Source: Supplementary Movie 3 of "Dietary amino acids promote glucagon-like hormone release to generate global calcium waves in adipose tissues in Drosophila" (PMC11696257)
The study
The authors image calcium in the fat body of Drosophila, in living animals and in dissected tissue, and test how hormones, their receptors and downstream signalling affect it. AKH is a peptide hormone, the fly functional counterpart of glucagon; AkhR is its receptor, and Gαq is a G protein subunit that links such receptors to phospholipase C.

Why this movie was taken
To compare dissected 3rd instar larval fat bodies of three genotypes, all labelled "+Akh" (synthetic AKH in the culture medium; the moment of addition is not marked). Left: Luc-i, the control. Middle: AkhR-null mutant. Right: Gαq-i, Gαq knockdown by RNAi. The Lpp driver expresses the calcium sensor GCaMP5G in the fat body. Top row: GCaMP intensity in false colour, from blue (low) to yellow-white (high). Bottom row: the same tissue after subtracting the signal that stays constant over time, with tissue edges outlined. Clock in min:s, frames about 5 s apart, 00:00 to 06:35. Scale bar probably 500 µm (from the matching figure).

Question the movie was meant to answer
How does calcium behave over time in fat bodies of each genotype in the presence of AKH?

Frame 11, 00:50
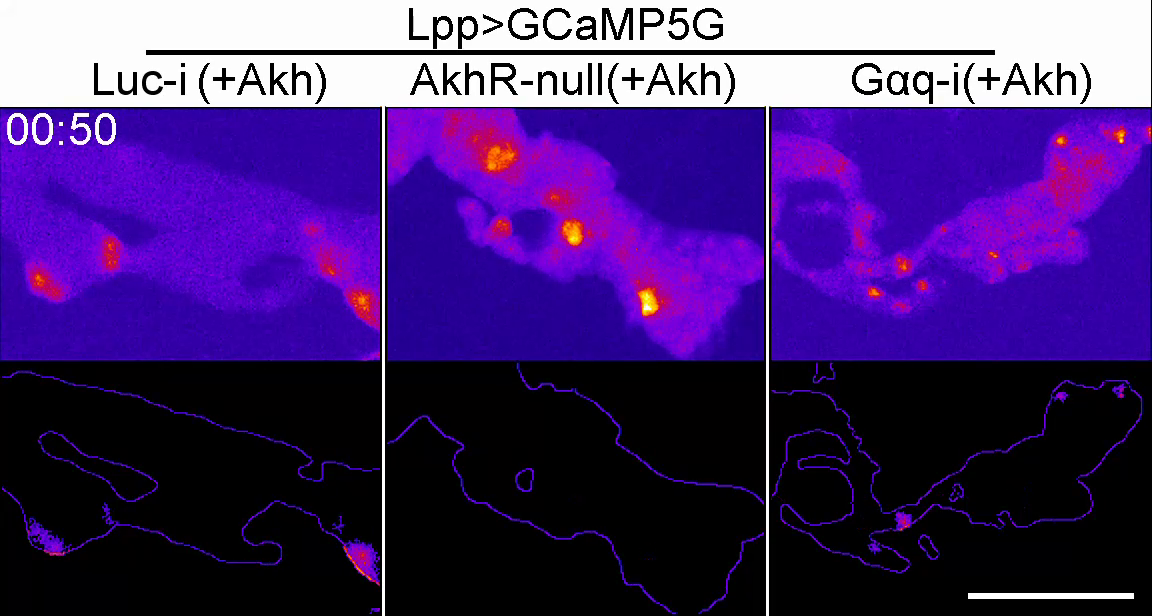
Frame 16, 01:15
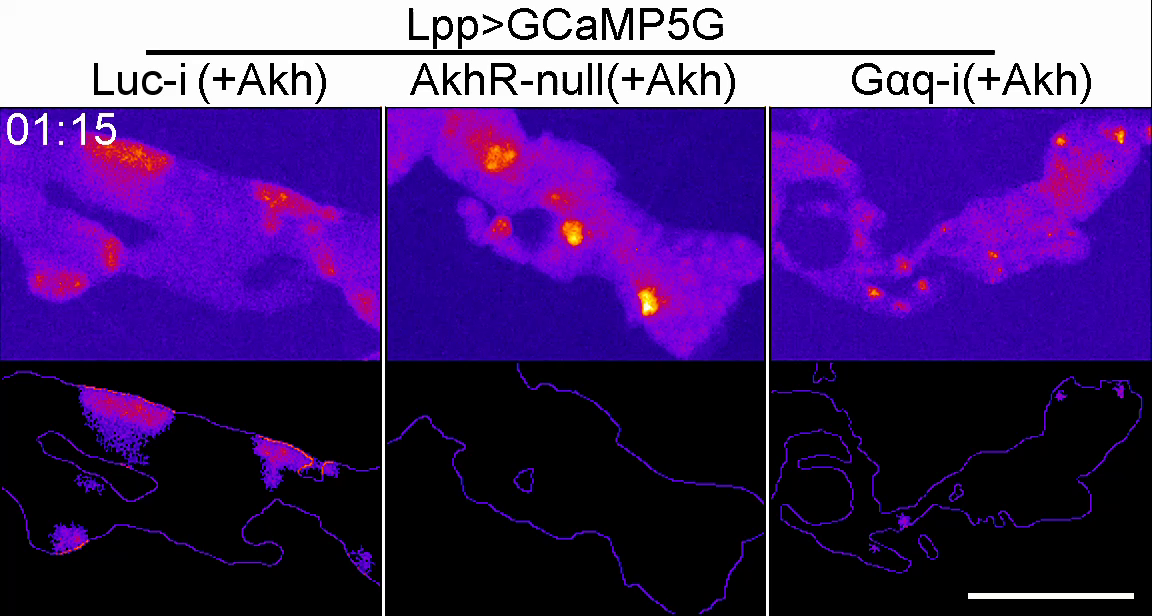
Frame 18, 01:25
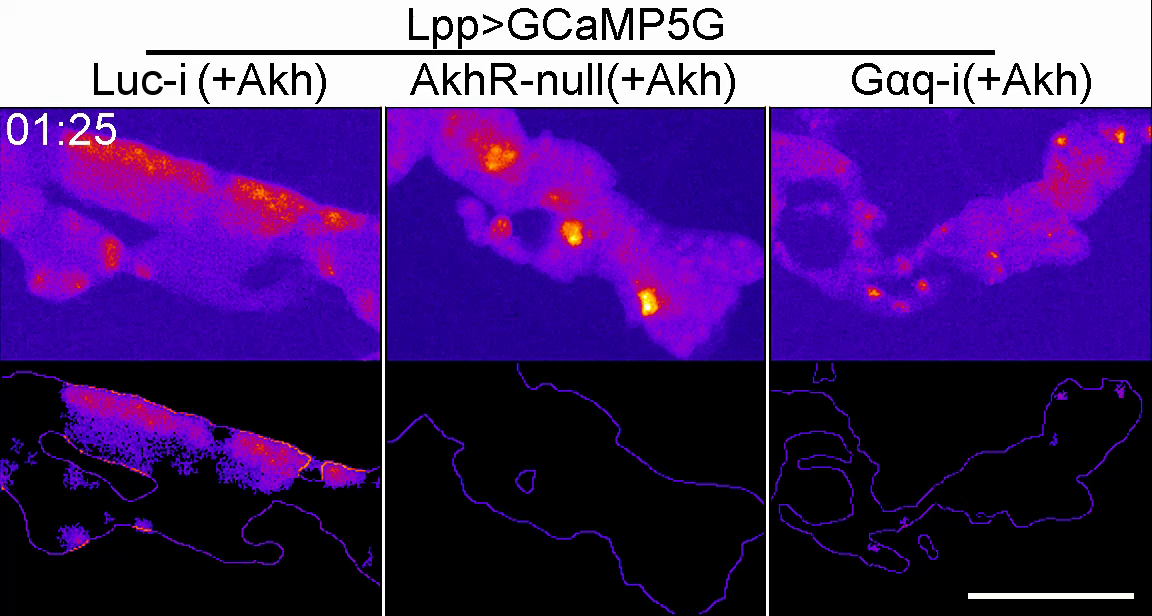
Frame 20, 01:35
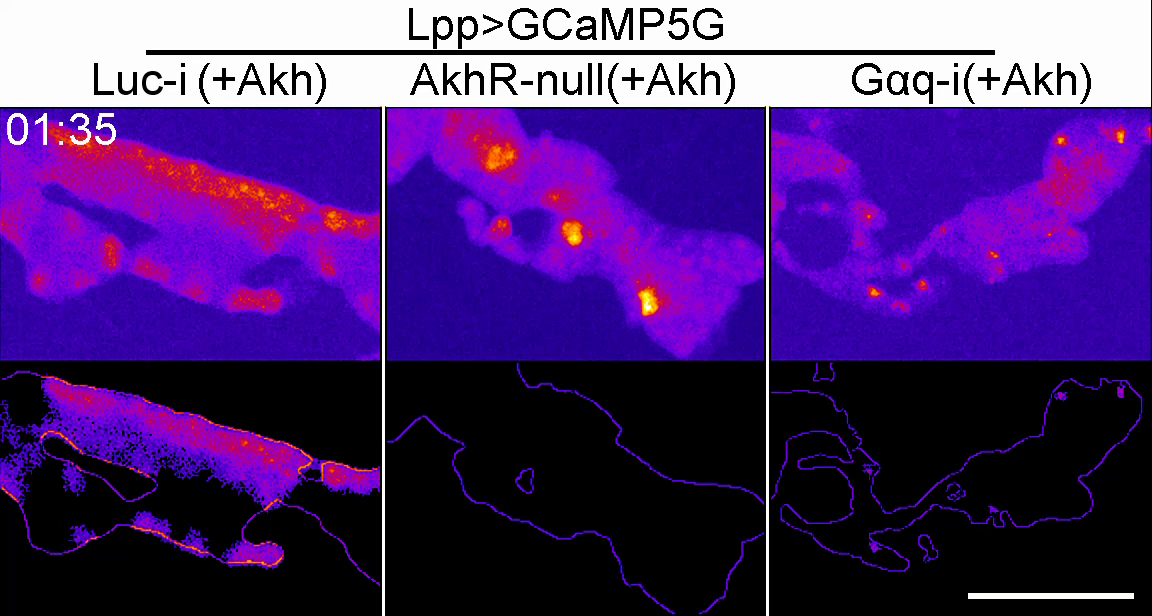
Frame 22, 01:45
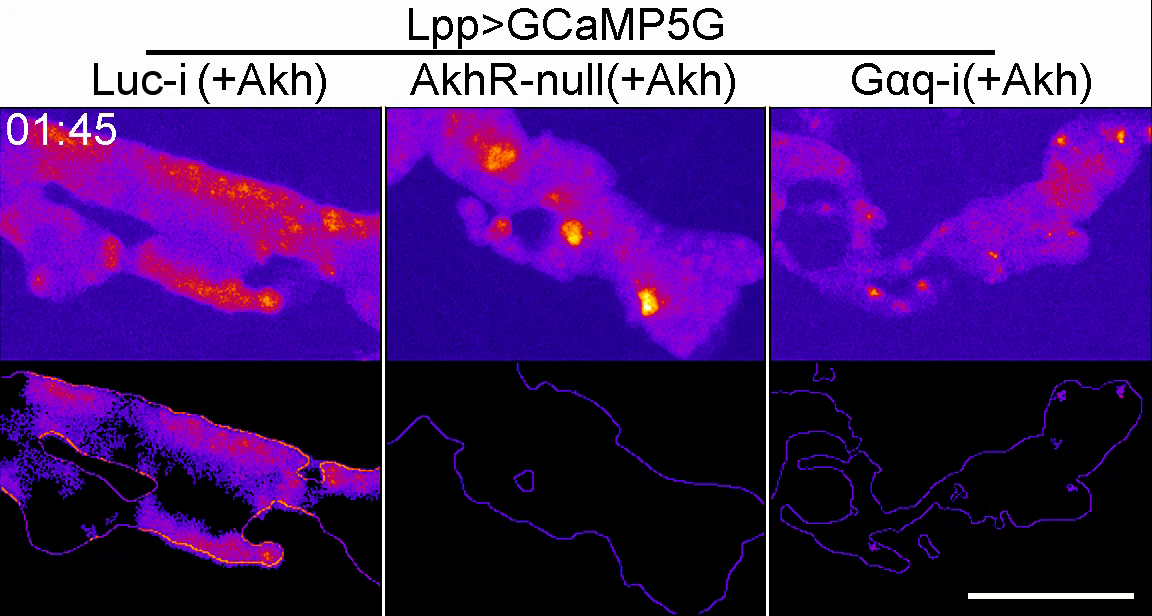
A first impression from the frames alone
Control tissue also has a slow mode: a compact calcium pulse crawls along one margin at about 2-3 µm/s while fast waves sweep the other margins. Seen: the active group starts at the steadily raised cells around 00:30. It moves toward the bridge as a compact patch, reaching its end position by about 01:55, and lingers until about 02:25. It repeats from about 02:45-03:00 to 04:00 in the same direction. Read roughly from the close-ups (if the bar is 500 µm), it covers about 200 µm in 85 s and then about 150 µm in 60 s, or 2-3 µm/s. During the first crawl, long-margin and lobe fronts move at 5-15 µm/s in the same tissue. Inference: this region may be weakly coupled or weakly excitable, or its pulse may be limited by slow IP3 build-up or diffusion rather than regenerative release. It also changes the reading of the Gαq knockdown, whose slow creep (about 3 µm/s) could be a normal mode that remains when the fast one is lost, not a degraded fast wave.

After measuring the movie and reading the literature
Slow calcium crawl is the ordinary local wave
In one hormone-treated piece of fly fat tissue, a calcium pulse crawled along one edge at about 3-4 µm/s in three of three bouts, close to the local-wave speed the authors already report, and speeds elsewhere grade up from it rather than forming a separate fast group.

What cannot be tested comes first: no one has perturbed this tissue, so the crawl's dependence on gap junctions and the reason for its slowness are inference.

What is seen is clear. In the control fat body of Movie 3 a calcium pulse crawls along the lower-left bulge in three of three bouts, from the same permanently bright cells toward the bridge, at 3.5, 2.7 and 4.0 µm/s whatever threshold is used. The first reader's speed is about right. The final position is not: the spot by the bridge is separate, firing late in bout 1, not at all in bout 2 and first in bout 3.

The claim of a separate slow mode fails its own test. The first reader said a single continuous speed distribution would refute it. Thinned to 276 blocks, local speeds form one hump, and one component fits better than two (BIC 500 against 510). The same method on synthetic waves cleanly separates 3 from 9, and 3 from 6 µm/s, so it would have seen two modes. An earlier unthinned fit leaned slightly toward more components. A front on the right flank is just as slow, 3.8 µm/s; upper-margin fronts run at 5.5-6.5 and the lobe faster.

Slow fronts appear in two of two other movies: a patch at 2.8 µm/s with a brain present and a median of 1.9 µm/s in the Movie 5 control. Fat alone and the AKH receptor mutant are nearly silent.

The paper already reports this: local waves at about 2.5 µm/s, many independent pacemakers, loss with Inx2 knockdown, with ex vivo speeds plotted in Fig. 3E. Seven of eleven line fits, all on the upper margin and lobe, exceed that range, so the oddity, if any, is the quick margins.

One modest point is left. Places tend to keep their speed from bout to bout, rho 0.51-0.61 in this tissue and a weaker 0.17-0.43 in Movie 2. The figures opened do not show it; regional wave speed is known in wing discs, linked to cell size. Repeated start sites and tissue outline could produce the same map, neighbouring blocks are not independent, and the lobe was not steady. I give real regional differences in coupling, size or excitability 0.3.

Nor can this movie recast the Gαq knockdown. It is one tissue with weak flicker, and scattered firing after Inx2 knockdown gives similar local values, so a slow fit is not proof of a surviving slow wave. Kymographs across many control explants with cell outlines would settle the regional question.

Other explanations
1. A distinct second mode (weakly excitable or IP3-limited). For: repeatable regional slowness. Against: one continuous distribution by a test that would have resolved two groups, including 3 against 6 µm/s; slow fronts elsewhere. 0.08.
2. Fixed cells firing by chance order. Against: same tip-to-bridge order in 3 of 3 bouts, r at least 0.98. For: the bridge foot does change its timing. 0.05.
3. Display artefact or drift. Against: false-colour intensity row used, static bright cells stay put, overlay masked, thresholds do not matter. 0.02.
4. Apparent speed raised by several start points or fronts meeting the edge obliquely. Fits the lobe (synchronous first bout); does not explain upper-margin fronts that spread from one focus at 5.5-6.5 µm/s. Because the start sites repeat, it could also produce part of the repeatable speed map. Concerns the quick margins, not the crawl.
5. Gαq-i creep is the surviving slow mode. Local fits have medians 1.3-2.2 µm/s from weak flicker in 1 tissue; cannot be decided. Local fits in Inx2-i also return a median of 2.1 µm/s although its cells fire in scattered fashion, so slow local fits in weakly coupled tissue do not by themselves show a wave.

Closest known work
Nearest: PMC11696257 (source, opened): same tissue and local-wave speed; gives per-tissue means, not regions.
PMC5317010 (opened): wing disc waves with region-dependent speed (15-18 µm/s pouch, 36 µm/s or more peripodium), linked to cell size; different organ.
PMC4980486 (opened): slow wing disc waves ~0.4 µm/s, InsP3R and Inx2 dependent; different tissue and speed.
PMC8601605 (opened): initiator and standby cells, PLC activity sets the pattern; a model for regional excitability.
PMC11213180 (preprint of the source, search listing only).
Left as new: a repeatable speed map within one fat body explant.

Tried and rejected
Whole-bulge centroid: contaminated by the upper tissue wave from about 80 s; replaced by kymographs. Pixel-level mixture model: pseudo-replicated; replaced by block thinning with a synthetic positive control. First lobe bout fit: r about 0.6, not trusted. Gαq-i and Inx2-i local fits: weak or scattered activity, not read as wave speeds. Movie 5 regional persistence: too few blocks.

